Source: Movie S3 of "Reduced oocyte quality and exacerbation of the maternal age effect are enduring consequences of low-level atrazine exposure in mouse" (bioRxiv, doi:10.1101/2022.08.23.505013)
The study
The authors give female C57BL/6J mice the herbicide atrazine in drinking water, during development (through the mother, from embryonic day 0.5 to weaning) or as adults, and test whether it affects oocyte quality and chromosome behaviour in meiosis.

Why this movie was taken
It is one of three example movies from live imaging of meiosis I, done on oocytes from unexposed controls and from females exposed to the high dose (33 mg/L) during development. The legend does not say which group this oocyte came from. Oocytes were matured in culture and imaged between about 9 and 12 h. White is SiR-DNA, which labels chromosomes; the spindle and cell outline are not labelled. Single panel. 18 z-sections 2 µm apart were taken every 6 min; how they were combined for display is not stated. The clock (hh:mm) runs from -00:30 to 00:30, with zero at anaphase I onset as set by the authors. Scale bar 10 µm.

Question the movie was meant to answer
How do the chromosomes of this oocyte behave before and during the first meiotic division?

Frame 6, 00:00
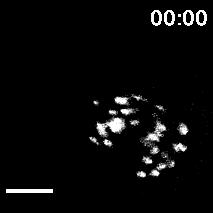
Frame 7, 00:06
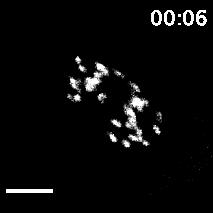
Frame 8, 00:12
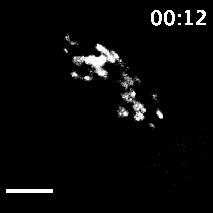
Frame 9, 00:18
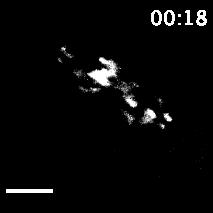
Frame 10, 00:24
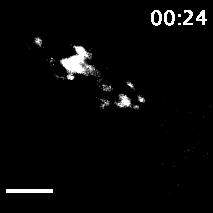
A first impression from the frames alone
Main masses stop parting at about 12-14 µm although leaders reach a normal-looking span, and tilt alone is hard to reconcile with this. Seen: from 00:06 to 00:24 the main masses stay about 12-13 µm apart, ending near 14 µm, while leading bodies at both ends span about 24-25 µm at 00:12-00:18. The authors' normal example reaches about 23 µm at 00:12. Inference: if tilt hid a normal 23 µm separation at 00:12, the axis would lie near 60° to the image plane. Leaders on that axis would then differ in depth by about 40 µm, more than the roughly 34 µm stack (18 sections, 2 µm apart). Leaders visible at both ends therefore argue against tilt as the full explanation, if they lie on the same axis. The leaders may mark positions near the poles, with the spindle roughly intact while most chromosomes fail to complete poleward movement. Unresolved arm cohesion or merotelic attachment could do this; the mechanism is a guess.

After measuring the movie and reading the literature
Dividing egg's chromosomes stay close in flat view
In one mouse egg that its authors classed as having lagging chromosomes, the two chromosome sets appear only 11-14 µm apart for half an hour while the one normal egg available reaches 30 µm, but the flat image cannot show how much is failed movement and how much is viewing angle.

The test that would decide this, 3D distance in the raw stack, cannot be run on a flat movie. What follows rests on one oocyte and one normal comparison.

At the first meiotic division a mouse egg should pull paired chromosomes into two compact plates that move far apart. In the authors' normal example the sets are 18 µm apart at six minutes, 28 µm at 18 minutes and 30 µm at the end. In this egg, labelled as lagging, the same measurement gives 12.5, 12.1 and 14.3 µm, stable to about 2 µm across thresholds. So the early stop is real in projection.

The contrast with 'normal' leaders is not. The first reader's comparison set an outer span against a centre-to-centre distance. Edge to edge, the normal egg spans 32-37 µm at 12-18 minutes and this one 27-28 µm, and only the upper-left end has a clear outlier. Nothing shows these bodies marking poles.

The argument against tilt also fails as written. An oblique plate shows its rim at both ends: a normal separation tilted 58 degrees gives a 24-26 µm span and fits the stack at 12 minutes. The chromosomes also jump 12.5 µm around onset, so the egg may have rolled.

I tested tilt by shape. Normal plates seen obliquely should still look wider across the axis than along it. At 6 minutes both sets do, as tilt predicts. By 12-18 minutes the lower-right set is stretched along the axis at every threshold; the upper-left one is so only through dimmer outlying bodies, while its bright core is not. Rendered round plates almost never gave the 12 and 18 minute shapes, but plates allowed to be longer in depth matched 4-10% of runs at 12 minutes, up to 26% at 24, and at most 2% at 18. Tilt is therefore disfavoured mainly by one frame. I put truly reduced separation at about 50% and mostly tilt at about 42%.

The paper shows this egg in Figure 3C and marks its lagging material; no separation distance was found in the text searched, nor in Figures 6, 7 or S2. It suspects the dye of raising errors. The nearest paper opened shows that 100 nM of this dye, with light, impairs separation and spindle elongation in human mitosis; a later preprint describes severe lagging in juvenile mouse eggs. What is left as new is one projected separation curve. Cause, spindle length and any link to atrazine are untested.

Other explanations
(1) Mostly tilt, with a normal-range 3D separation and part of a set outside the stack, alongside the few laggards the authors mark: about 42%. For: the first reader's argument against it fails. If the end bodies are plate rims, a 58 degree tilt of a 12-15 µm plate predicts an outer span of 23.5-25.9 µm at 0:12 and needs 29-30 µm of depth, inside the ~34 µm stack; at 0:18 about 35 µm, borderline. Shape at 0:06 fits, and depth-elongated plates fit 0:12 and 0:24 tolerably. Against: shape at 0:18; one upper-left body 8-10 µm from its set.
(2) SiR-DNA plus imaging light as the cause of any real part: untested; perhaps a third of the best explanation. For: the authors say the dye appeared to raise their baseline, and used 100 nM; at 100 nM it impaired anaphase separation and spindle elongation in human cells. Against: S1 had the same dye and parted normally, 1 of 1.
(3) Full-length spindle, poles marked by the end bodies, chromosomes failing to reach them: about 5%. Against: outer span 24-28 µm, below S1 and below a published control spindle of 33.6 µm that elongates ~7 µm; but tilt would shorten this span too, so it is not excluded.
(4) Segmentation or display artefact: about 3%; separation is stable over thresholds, though shape is not.

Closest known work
Nearest, PMC10509460 (passages opened): SiR-DNA with light causes chromosome entanglement, poor separation and reduced anaphase spindle elongation. Same: dye, 100 nM, short separation. Differs: mitosis in human cell lines, poles measured in 3D.
PMC13192740 (passages opened; overlapping authors, 2026 preprint): juvenile mouse oocytes show severe anaphase I lagging (92% against 15% in young adults), reduced by weakening cohesion. Same: mouse oocyte anaphase I lagging. Differs: juveniles, excess cohesion; no bulk separation distance in the passages read.
PMC7341875 (passages opened): control mouse oocyte spindles 33.6 µm when first bipolar, elongating ~7.2 µm in anaphase. Normal reference with labelled spindles.
PMC4755749 (passages opened): human oocytes, kinetochore splitting, merotely, lagging.
PMC6680117 (abstract only): 3D tracking in mouse meiosis II. PMC5471253 (abstract only): atrazine and meiotic prophase.
Left as new: only a projected separation curve for one lagging mouse oocyte.

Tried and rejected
Signal loss as proof of tilt: rejected, S1's far set dims too. Mid-zone signal as proof of laggards: weak alone, since oblique plate rims could reach there (inference). The '40 µm depth' argument: rejected as written. My first claim that simulation makes tilt very unlikely: narrowed, since a check used only round plates and one threshold; with depth-elongated plates and an off-centre stack only 0:18 stays hard to explain, and the upper-left elongation vanishes in the bright core. Background haze as a roll marker: too sparse (45-777 pixels). S2 as a second case: not measurable. Counting chromosomes per set: not attempted, masses merge and saturate.

